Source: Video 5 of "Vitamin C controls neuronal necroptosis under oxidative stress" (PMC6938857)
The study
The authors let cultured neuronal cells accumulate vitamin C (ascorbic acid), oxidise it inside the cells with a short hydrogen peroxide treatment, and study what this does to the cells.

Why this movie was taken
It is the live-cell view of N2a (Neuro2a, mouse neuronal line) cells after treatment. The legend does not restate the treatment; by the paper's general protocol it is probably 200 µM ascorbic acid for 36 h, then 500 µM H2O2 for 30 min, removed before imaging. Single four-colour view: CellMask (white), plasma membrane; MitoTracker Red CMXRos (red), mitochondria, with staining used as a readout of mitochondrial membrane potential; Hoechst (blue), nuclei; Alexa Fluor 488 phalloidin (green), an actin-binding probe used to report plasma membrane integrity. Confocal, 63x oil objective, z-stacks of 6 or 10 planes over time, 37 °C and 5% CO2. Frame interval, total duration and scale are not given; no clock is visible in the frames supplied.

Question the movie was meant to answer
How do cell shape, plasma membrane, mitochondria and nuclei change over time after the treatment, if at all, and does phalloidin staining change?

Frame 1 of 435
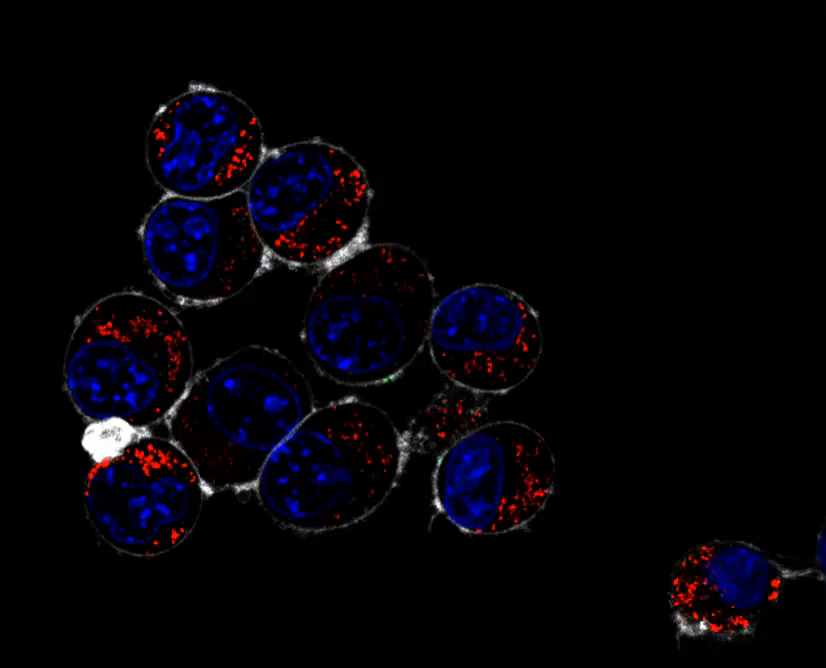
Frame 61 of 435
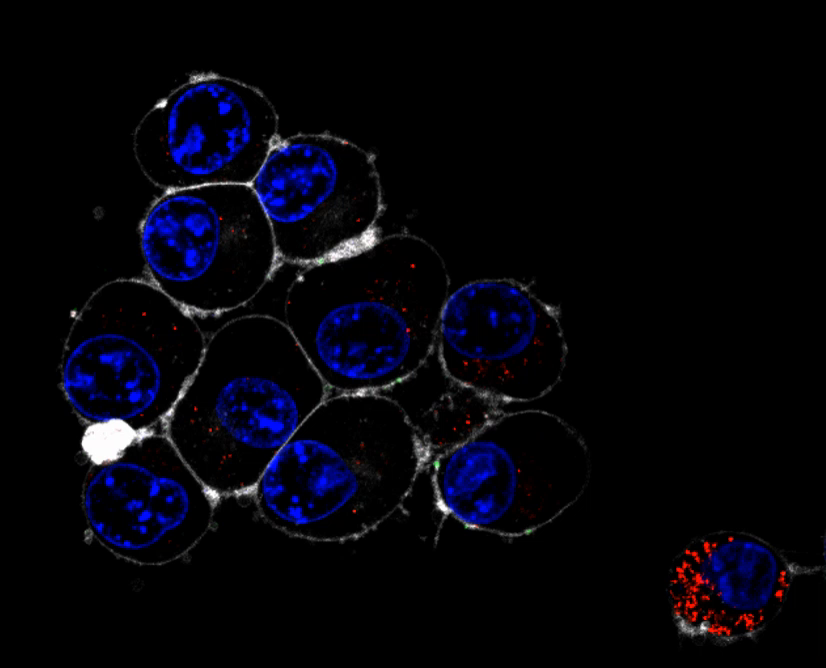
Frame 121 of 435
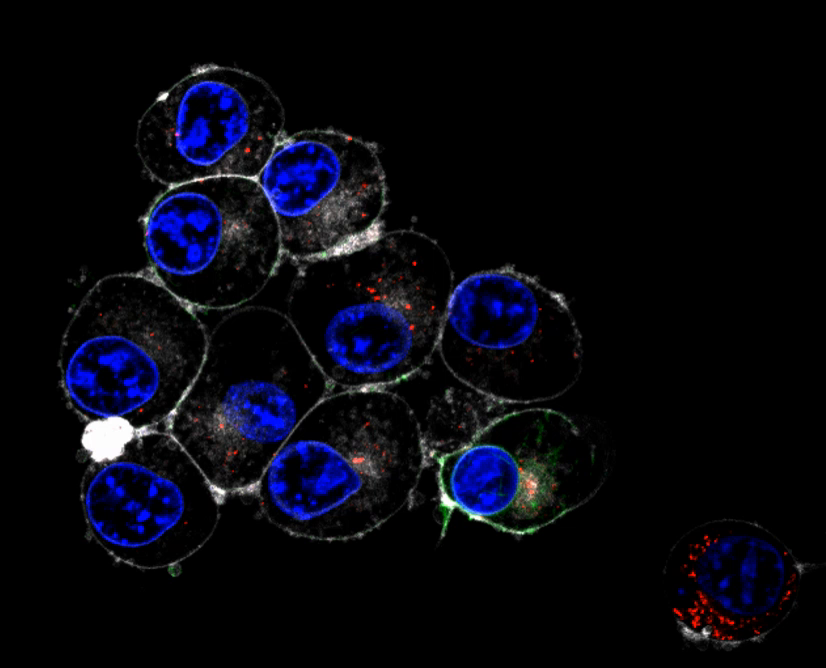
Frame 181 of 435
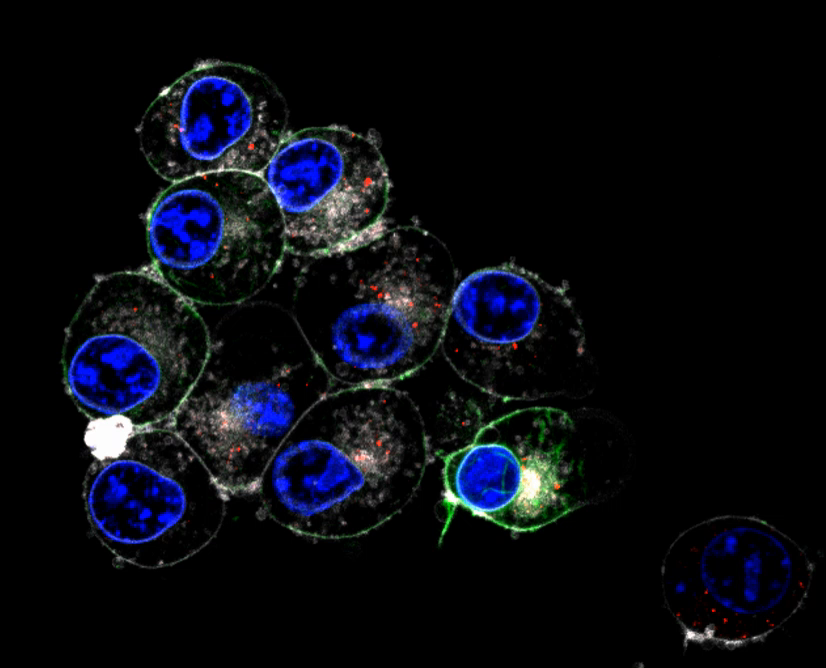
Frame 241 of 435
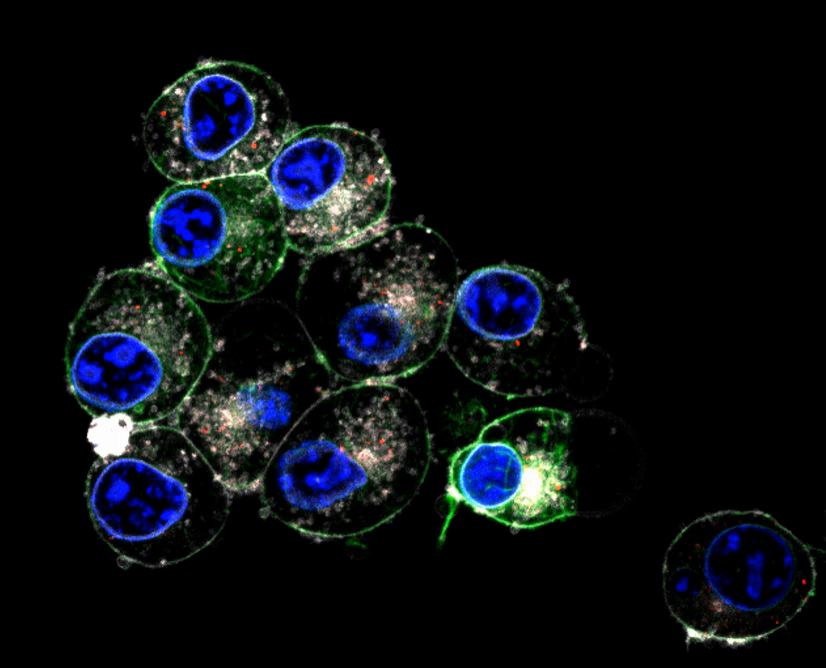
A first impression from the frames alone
A phalloidin-positive speck present before death sits where the first ruptured cell later labels most strongly. Seen: a small phalloidin spot lies on the inner edge of the lower-right cell from the first images. That edge and the process base strengthen by about frames 61-97, before phalloidin spreads inside by frames 109-121. A similar spot under the upper central cell stays in place, and that rim later becomes one of its better-labelled parts. Inference: the specks may mark pre-existing local lesions or weak adhesion sites from which the barrier fails, which could explain why rupture does not follow the order of mitochondrial loss. The second speck persists for a long time without rapid filling, so a speck alone is not sufficient.

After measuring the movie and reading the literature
Early actin-dye specks do not mark rupture sites
Small spots of an actin dye sit on the edges of nerve-like cells long before they die, but in the two movies that could be measured they did not predict which cell fills with dye first or, in six cells tested, where it first enters.

Limits first: the lesion idea needs annexin V, a small dead-cell dye and CHMP4B, none of which is here, and there is no untreated phalloidin control. The position and order tests could be run, and they went against the claim.

The specks are real. With CellMask removed by green minus red, 2 of 11 cells in the main movie carry one at the first of 29 real time points. The one on the lower-right cell persists for at least eight time points.

It is not where that cell later labels most strongly. It lies at the neighbour contact, about 53 px from the process base, which shows little phalloidin early and then overtakes it; at t10, 28% of the brightest pixels are near the base and 6% near the speck. CellMask saturation weakens the early negative at the base. In the reader's favour, the speck's edge is among the first points to rise at t6-t7.

Specks do not predict order in the main movie: over 11 cells, correlation -0.16, p 0.65. The two cells with specks at t1 fill first and near-last.

Video 8 tests position. Fourteen of 17 cells carry specks in most early time points, including 9 of 11 that had not filled by the end. Fillers and non-fillers do not differ (p 0.80 and 0.76), though the medians lean towards fillers. In six filling cells the brightest-speck sector was the first-entry sector in none with the narrower ring and in one with the wider; combined p 0.54 and 0.41. The same measure finds the entry pattern again at the next time points (rho 0.84-0.95), so it can detect a match. With n = 6 a weak bias is not excluded. My first version gave five positive correlations, but its 'before' window overlapped entry. Two cells do brighten at fibre-linked specks while filling.

The ordinary reading is probe bound on contacts and fibres, followed in open cells by labelling where actin is dense. That is inference; leaky tips, remnants and aggregates are not separated. The result covers N2a cells in two movies only; the HN33.11 and cortical movies could not be scored.

The source paper, the nearest opened, reports phalloidin-permeable bubbles before rupture, not specks or entry sites. Fig. S6 pictures could not be viewed. Seven searches found no such link in print, but the predictive claim is unsupported, so I score it low.

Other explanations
1) Pre-existing lesion or weak adhesion site that fails: about 8%. For: speck A edge rises early; cell A in Video 8 enters on its fibre side (wider ring). Against: 0-1 of 6 cells match, combined p 0.41-0.54; no order relation in 11 cells. Needs annexin V, small dye and CHMP4B; cannot be run here.
2) Stuck extracellular probe or debris: about 15%, overlaps the best explanation and would equally end the claim. For: probe loaded 10 min and washed. Against: fibre-shaped, contact-located, persistent specks.
3) Display effect: unlikely for the speck (G exceeds R and B, 61,188,72 at t3); plausible for the apparent strengthening of the saturated process base.
4) Codec, splice or bleed-through: unlikely; seen in 8 independent acquisitions.

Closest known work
PMC6938857 (source, opened): nearest. Same cells and probe, phalloidin-permeable bubbles before rupture; no rim specks or entry sites.
PMC6551822 (opened, passages): phosphatidylserine exposure and vesicle shedding before permeabilisation in necroptosis; no phalloidin speck or rupture site.
PMC6294780 (opened, passages): order of events before rupture in pyroptosis; no site prediction in the passages read.
Abstract only: PMC9622947 (ESCRT puncta at damaged membrane), PMC13504987 (phalloidin is impermeant), PMC7617726 (swellings on retraction fibres).
Left as new: only that specks exist on cells not yet filled and did not predict entry; this is a caution about the probe, not a finding.

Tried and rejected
First Video 8 sector test and counts: pre-window overlapped entry, and B, C, F, L, N counts could include the dead neighbour; replaced by a check. Rim kymograph: outline slips at right-hand angles from t7-t9. Raw green: includes grey CellMask. Fixed boxes after t11: rim moves. mmc8/mmc9: too few clean cells, mmc9 changes focus. 3D-animation movies not opened (no phalloidin time course). Untreated phalloidin control: none available.

